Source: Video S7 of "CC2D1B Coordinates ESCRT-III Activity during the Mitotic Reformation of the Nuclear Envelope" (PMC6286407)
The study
The authors examine how ESCRT-III, a membrane-remodelling machinery, is regulated while the nuclear envelope re-forms at the end of mitosis in cultured human cells. They film tagged proteins in live dividing cells after silencing chosen genes with siRNA.

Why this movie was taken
It is part of the initial characterisation of a GFP fusion used later in the study. HCT116 cells stably express CHMP2A-L-GFP (green; the ESCRT-III subunit CHMP2A joined to GFP by a 25-nm flexible linker, at sub-physiological level) and H2B-mCherry (red/orange; chromatin). Two conditions play one after the other, labelled in the frames: siCtrl (control siRNA), then siCHMP7 (siRNA against the ESCRT-associated protein CHMP7), starting about 8 s into playback. Different cells are filmed in the two parts. Spinning disk confocal, 100x objective, one image every 15 s. No clock or scale bar is visible in the two frames checked.

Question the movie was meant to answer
Where is CHMP2A-L-GFP during and after chromosome separation, and does its distribution over time differ between control and CHMP7-silenced cells?

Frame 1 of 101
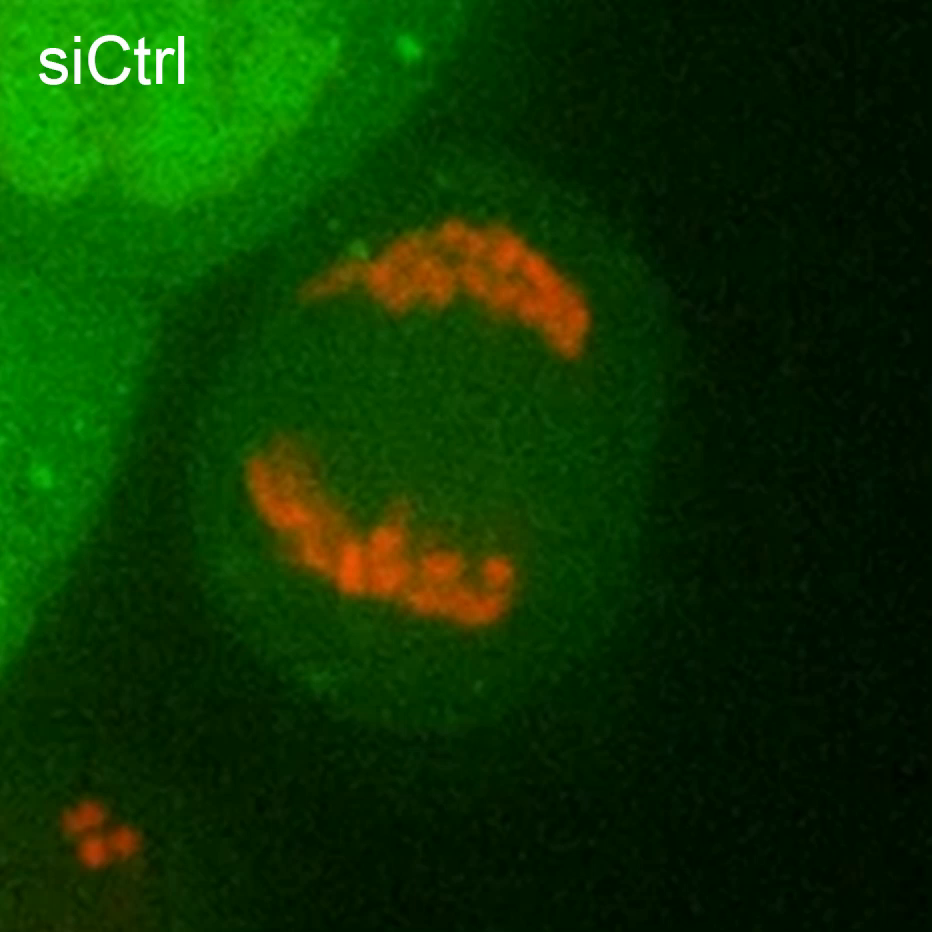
This HCT116 cell, treated with control siRNA, is in anaphase: spindle forces have separated its sister chromatids into two H2B-mCherry masses. The chromatin is still condensed enough to show individual lumps, with a few arms trailing toward the midzone. The cell remains rounded, with no clear cleavage furrow.

CHMP2A-L-GFP is mostly diffuse in the cytoplasm, including between the chromatin masses, and forms no rim or bright foci on their surfaces apart from one faint spot beside one mass. The subunit therefore seems largely unassembled. The neighbouring cell has a much stronger GFP signal, probably because expression varies between cells, so brightness is best compared within a cell.

From other work, ER-derived membranes wrap the chromatin discs in late anaphase, leaving holes where spindle microtubules pass through. CHMP7 binds the inner nuclear membrane protein LEM2 at these sites and recruits other ESCRT-III subunits. CHMP2A joins the filaments downstream, and they help to close the holes and, with spastin, clear microtubules; VPS4 then disassembles them. ESCRT-III later acts at the midbody in abscission.

The experiment asks whether CHMP2A-L-GFP gathers on the chromatin as this cell exits mitosis, for how long, and whether that needs CHMP7. This frame gives the baseline before any clear recruitment.

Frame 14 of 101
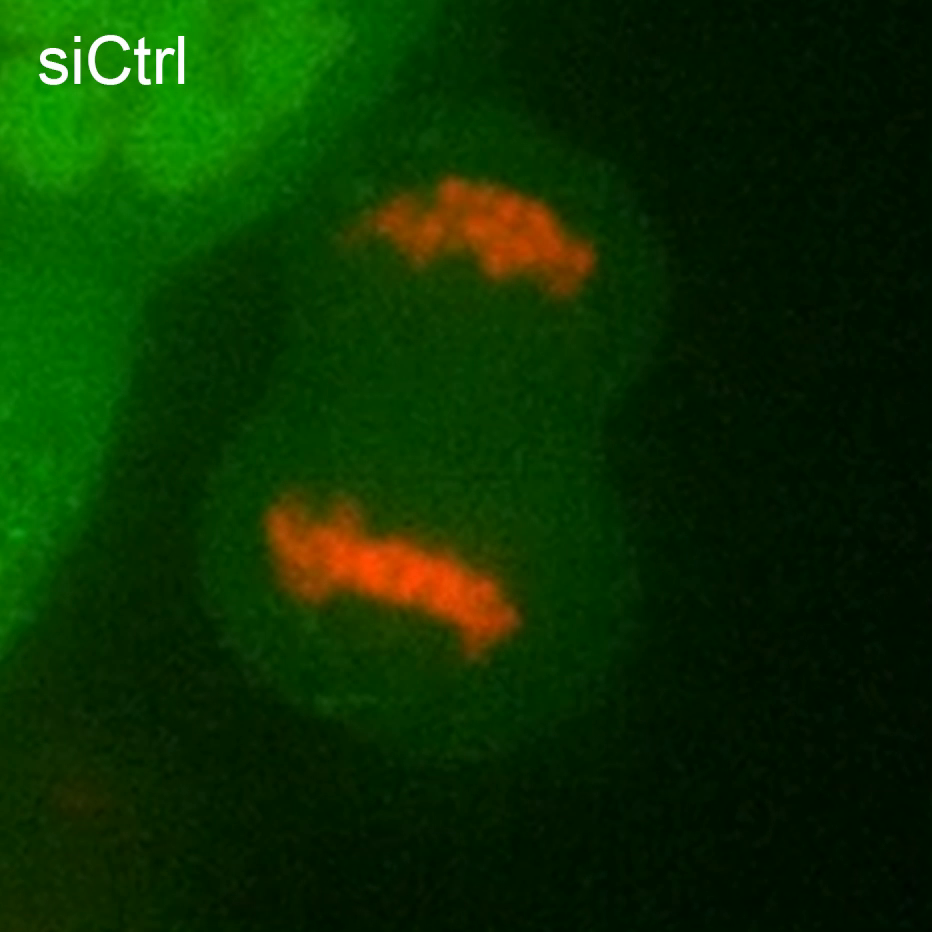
The cell moves from anaphase into early cytokinesis, but CHMP2A-L-GFP still has not assembled visibly on chromatin. The chromatin masses move modestly further apart as the cell lengthens, consistent with anaphase B spindle elongation. A cleavage furrow appears between them and deepens on both sides, probably as RhoA-driven actomyosin contracts at the equator. Each set of chromosomes also draws into a tighter plate, with trailing arms pulled in and individual lumps less distinct. In other human cells, BAF crosslinks chromosomes at this stage, helping membranes enclose them as a single nucleus.

CHMP2A-L-GFP remains diffuse, without a persistent rim or foci on either plate or enrichment at the furrow. The faint spot beside one mass faded early, so it was not the start of sustained recruitment; small spots elsewhere in the cytoplasm also come and go and may be endosomes. Nuclear membranes are not labelled, but the delay fits CHMP2A joining only once they have largely wrapped the chromatin.

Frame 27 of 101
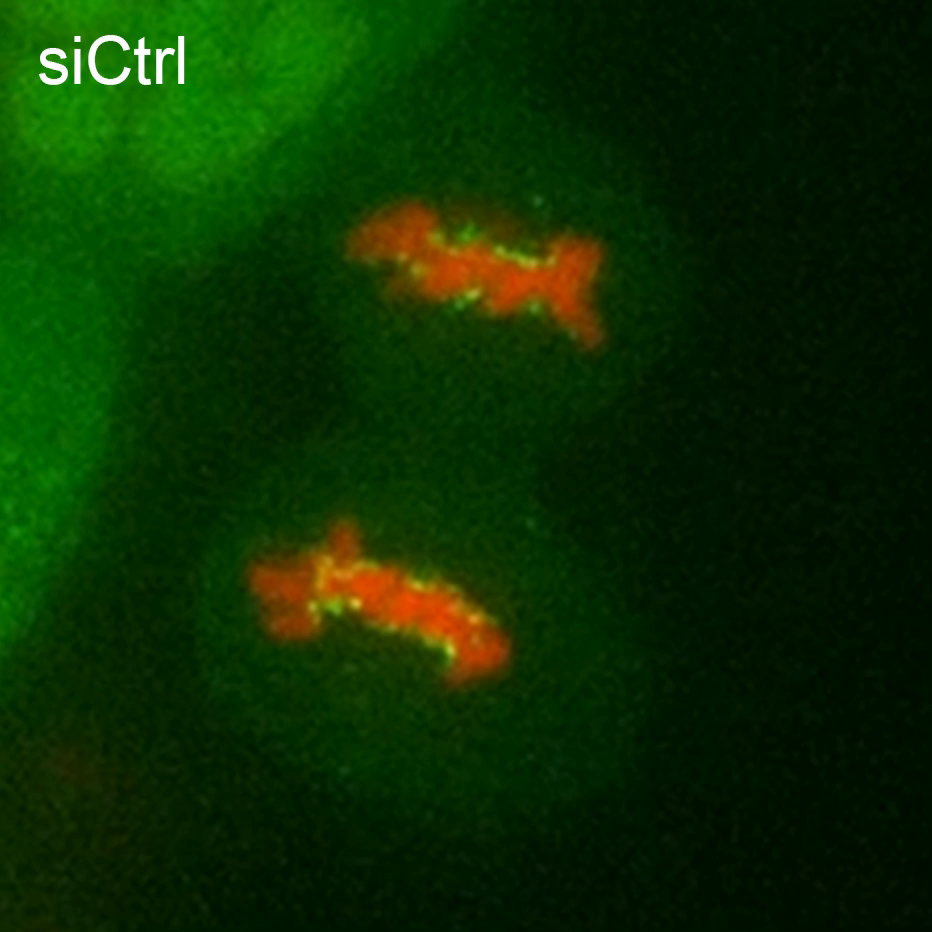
CHMP2A-L-GFP now assembles on the re-forming nuclear envelopes, on both sister chromatin plates at nearly the same time. The first lasting foci appear a little over 1 min into this interval, about 4.5 min after the first frame. Over the next 1.5–2 min they multiply and brighten into broken, beaded lines. This synchrony suggests a shared cell-cycle cue, probably loss of the CDK1 phosphorylation that weakens CHMP7 binding to LEM2 [PMC8324300], together with progress in membrane wrapping.

On both plates the pole-facing surface fills first, and the midzone-facing surface follows, after about half a minute on one plate and over a minute on the other. The foci line the middle of these surfaces and leave the outer ends mostly bare. This matches the "core" region known from other work, with an outer face toward the pole and an inner face toward the midzone [PMC12607486], so each focus probably marks a hole being sealed. CHMP7 can also assemble without microtubules [PMC8324300], so a focus need not mark a microtubule. On one plate, foci also cross the chromatin near one end, perhaps along a membrane-lined channel or fold.

Meanwhile, the furrow narrows further, plate separation barely changes, and the plate ends thicken into lobes, probably as chromatin begins to expand. CHMP2A shows no midbody enrichment yet.

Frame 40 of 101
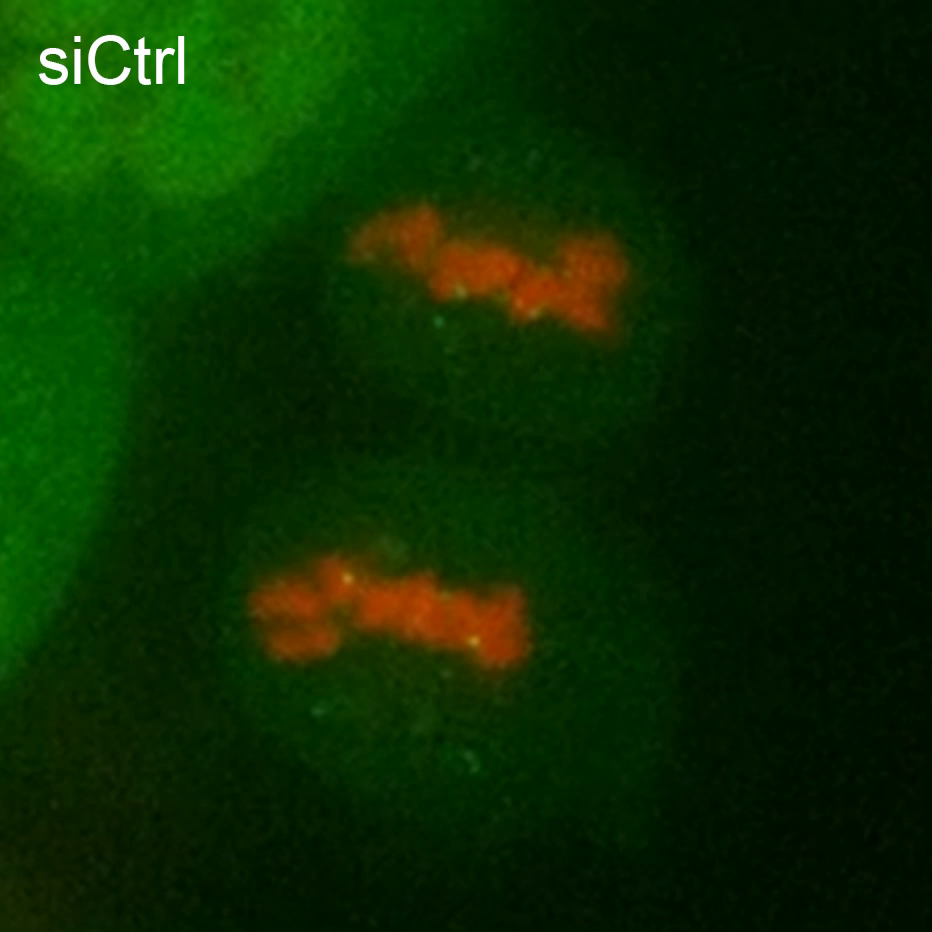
CHMP2A-L-GFP now leaves the re-forming envelopes of both daughters, completing most of a recruitment pulse that runs roughly 5 min from first foci to near-disappearance. The plate crossed by foci declines first, falling to half its peak about 1.5 min before the other plate does, so the onset was nearly synchronous but the decline is not. Continuous stretches break into separate dots, and only a few weak ones remain.

The order of clearance differs between plates. On the later plate, the pole-facing side, which filled first, also clears first. On the earlier plate the middle of the pole-facing side empties early, yet one focus near its end on that side persists. Filling order therefore does not simply set clearing order, and each site may disassemble on its own schedule.

Bleaching is an unlikely cause, since the neighbouring cell's GFP falls by only about a tenth. VPS4 probably strips the subunits as holes seal, though sealing itself is not shown.

Chromatin remains lobed and thickens only slightly. Its weaker H2B-mCherry signal may combine early decompaction with bleaching. The furrow has narrowed further, still without visible CHMP2A at a midbody, while faint cytoplasmic puncta, possibly endosomes, become more noticeable.

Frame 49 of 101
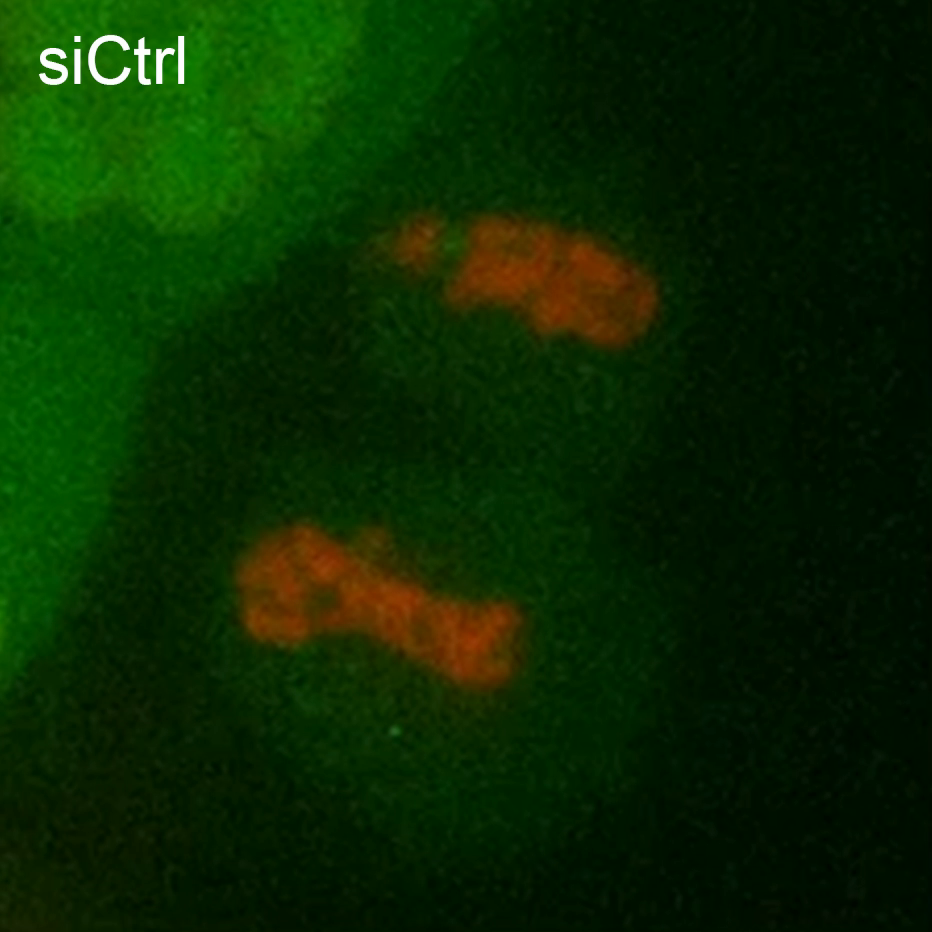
The daughters now finish clearing CHMP2A-L-GFP from their nuclear envelopes, and their nuclei begin to expand. The last chromatin-associated foci fade over about 1.5 min, so the whole pulse lasts about 6.5 min. The daughter that lost most of its signal first keeps the last foci, so clearance seems to be timed site by site rather than daughter by daughter. One of them, at the end of its pole-facing surface, persists for about another minute.

The very last focus lies in a chromatin-free gap inside one lobe of the same daughter. It appears in this position after about half a minute with none visible there and lasts under a minute, so it may be a late or renewed assembly at a membrane-lined fold, or a spot drifting through the focal plane. It does not show that this site seals slowly.

As the foci disappear, the chromatin swells in both daughters, by roughly a third in one and a sixth in the other in this plane. Its edges smooth and its lobes round up, most clearly in the daughter that kept its beaded lines longer. Decompaction and import-driven growth would explain this and fit a largely sealed envelope, though neither import nor sealing is measured. In that rounder daughter a small chromatin lobe remains apart in this plane, perhaps joined out of focus.

A few cytoplasmic puncta still come and go, and CHMP2A shows no visible midbody enrichment yet.

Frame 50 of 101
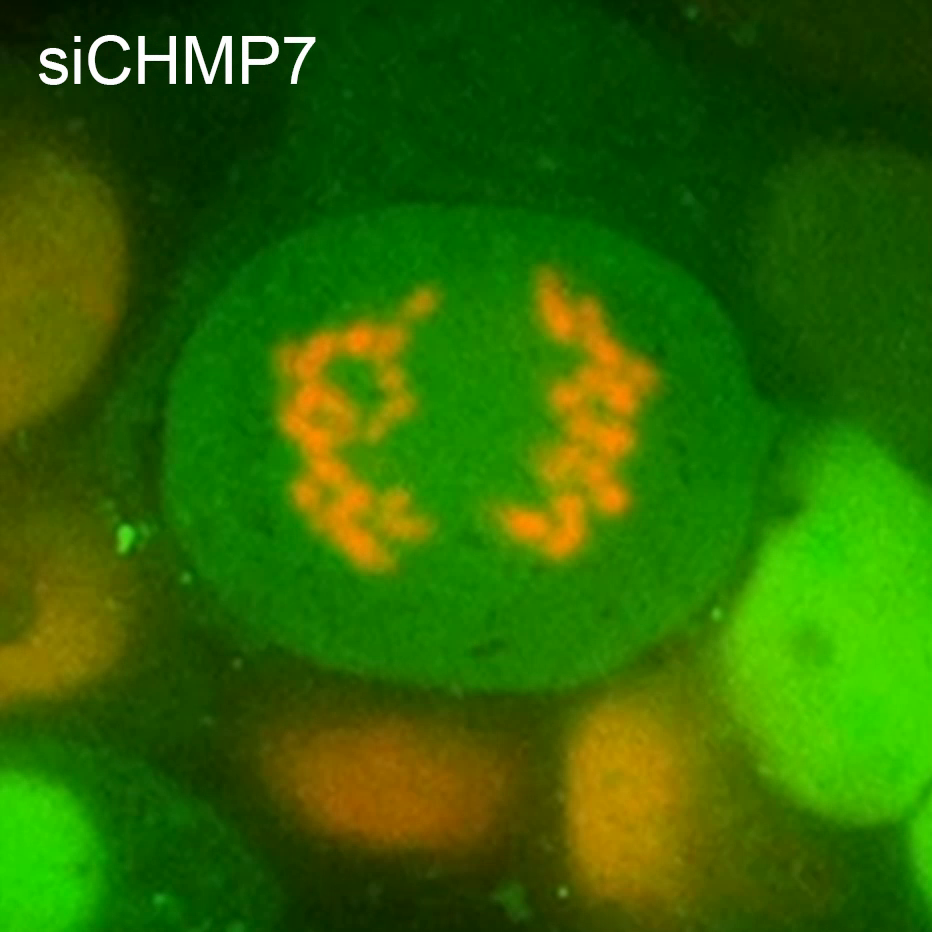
The recording switches here to a different HCT116 cell, treated with CHMP7 siRNA, so the abrupt change is not a step in the control cell's division. This cell is in anaphase, slightly earlier than the control's first frame. Its sister chromatids have separated into two still-condensed, lumpy masses whose outer arms trail toward the midzone, and the cell is oval with no furrow. CHMP7 loss, if effective, has therefore not prevented chromosome separation.

CHMP2A-L-GFP forms no foci or rim on chromatin. It is diffuse, but about a fifth brighter in the spindle region, including the midzone and a chromatin-free gap in one mass, than in the cytoplasm near the poles. This is probably free protein filling a zone from which organelles are excluded; the control showed little of this difference. The absence of foci matches the control at this stage, so it cannot yet reveal a CHMP7 effect. The signal is brighter here, from higher expression or different display scaling, so weak recruitment could be harder to see above background.

In the control, foci appeared about 4.5 min after its first frame. If CHMP7 is the main recruiter, that pulse should be lost, weakened or delayed here.

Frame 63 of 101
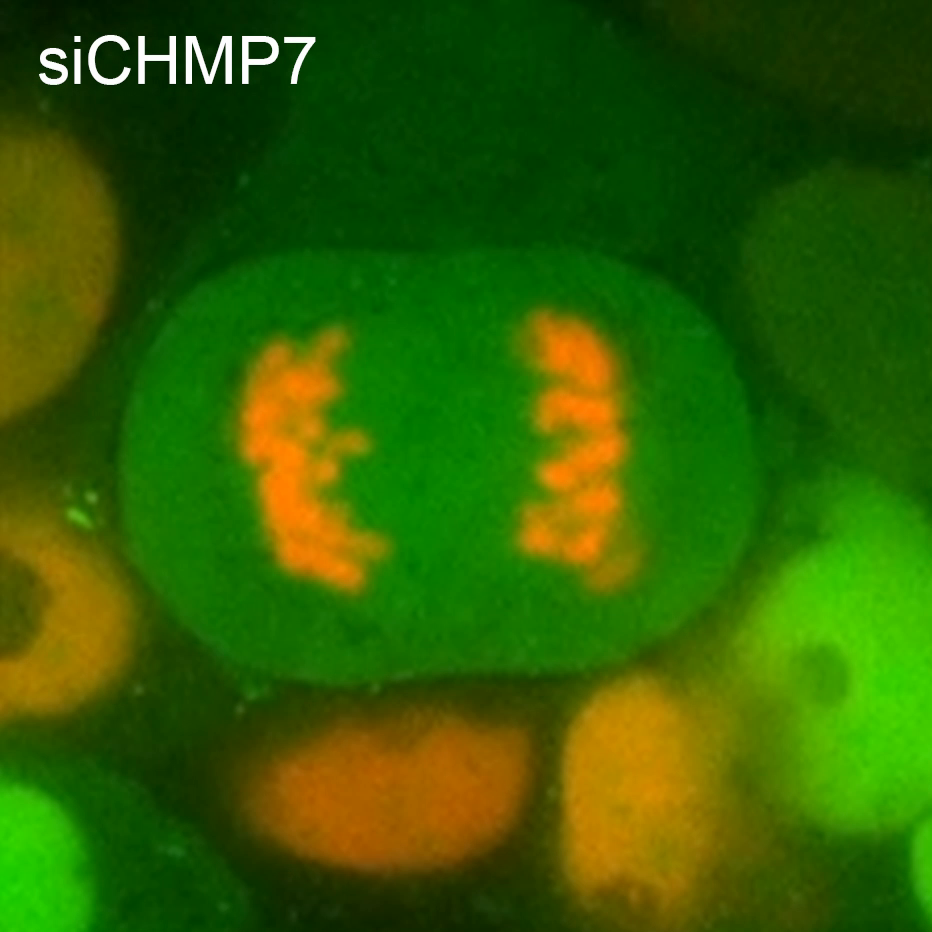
The CHMP7 siRNA-treated cell moves through anaphase B toward cytokinesis, while CHMP2A-L-GFP remains unassembled on chromatin. Over about 3 min the plates move modestly apart and the cell lengthens and narrows. Its equatorial cortex flattens on both sides, probably as actomyosin contraction begins. Both sets of chromosomes draw into denser plates; the gap in one mass closes as its arms pull in, though one short arm still points toward the midzone. This early compaction therefore goes ahead under CHMP7 siRNA. A faint lobe at the pole-facing end of the other plate is probably chromatin entering the focal plane.

CHMP2A-L-GFP forms no foci or rim on either plate, but the control had none after the same time either, so this is not yet a CHMP7 effect. The control was already furrowing clearly by then. This cell is slightly behind, so its recruitment window may open later and should be judged by furrow stage as well as elapsed time.

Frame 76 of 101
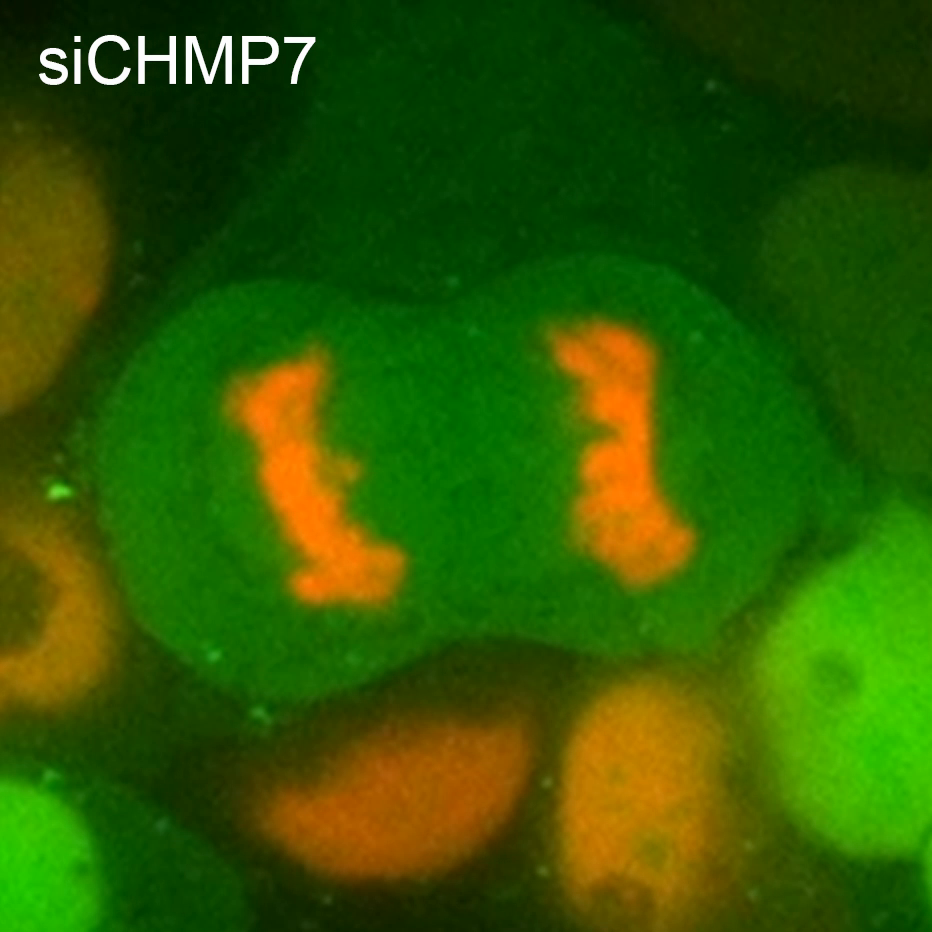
The CHMP7 siRNA-treated cell now enters cytokinesis, but CHMP2A-L-GFP still has not assembled on its re-forming nuclei. The equatorial cortex starts to bend inward about a minute into this interval, on one side first, and both sides are clearly indented by the end. The cell also lengthens and the plates separate modestly further. The chromosomes merge into denser plates with smooth pole-facing edges and thickened ends, so compaction still proceeds under CHMP7 siRNA, although one short arm projects toward the midzone.

After the same elapsed time, about 6.5 min, the control had beaded CHMP2A lines on both plates; here the surfaces remain bare. This is the first difference in the direction expected if CHMP7 recruits ESCRT-III. The furrow is still shallower than the control's when its foci appeared, however, so slower mitotic exit could also explain the absence. The next few minutes, as the furrow closes, should distinguish loss from delay. Scattered puncta near the cell edge, probably endosomal, are not on chromatin.

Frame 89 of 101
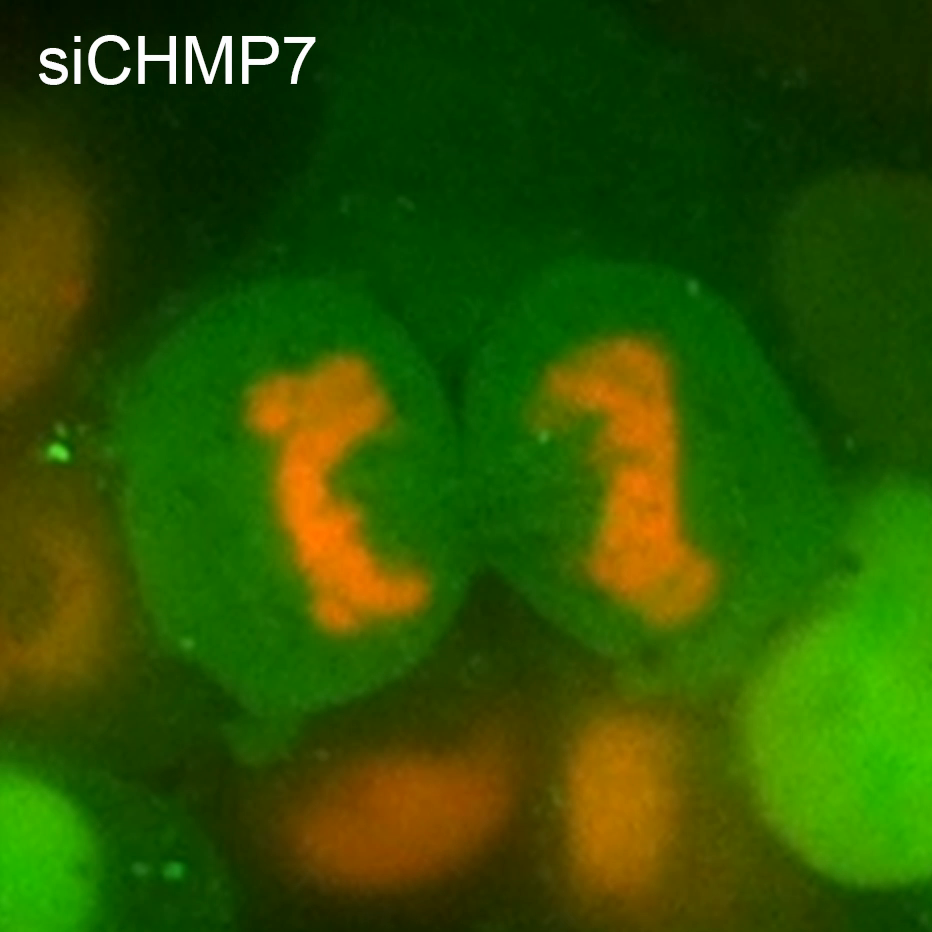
The CHMP7 siRNA-treated cell carries its furrow almost to completion, yet CHMP2A-L-GFP still does not assemble on either chromatin plate. Over about 3 min the cortex cuts inward from both sides, leaving a narrow bridge and two rounded daughters. Blebs swell at the cell's outer cortex, and the largest stands out for about a minute before it merges into the rounding daughter. Polar blebs are thought to relieve pressure from the contracting ring.

About a minute into this interval the furrow reaches the depth at which the control's first foci appeared, and it then passes the stage of the control's beaded lines, so simple slowness is a weaker explanation than before. The recruitment pulse appears lost or strongly reduced, as expected if CHMP7 recruits ESCRT-III here. A punctum comes and goes near the inner face of one plate during the last 1.5 min, but a single mobile spot could be an endosome. Foci as bright as the control's, or half as bright, should stand out above this cytoplasm; much weaker ones could be hidden.

Plate separation barely changes, while the plate ends thicken into lobes and curl toward the midzone, and the short arm is drawn in. Chromatin remodelling therefore continues without visible CHMP2A recruitment; envelope sealing is not measured.

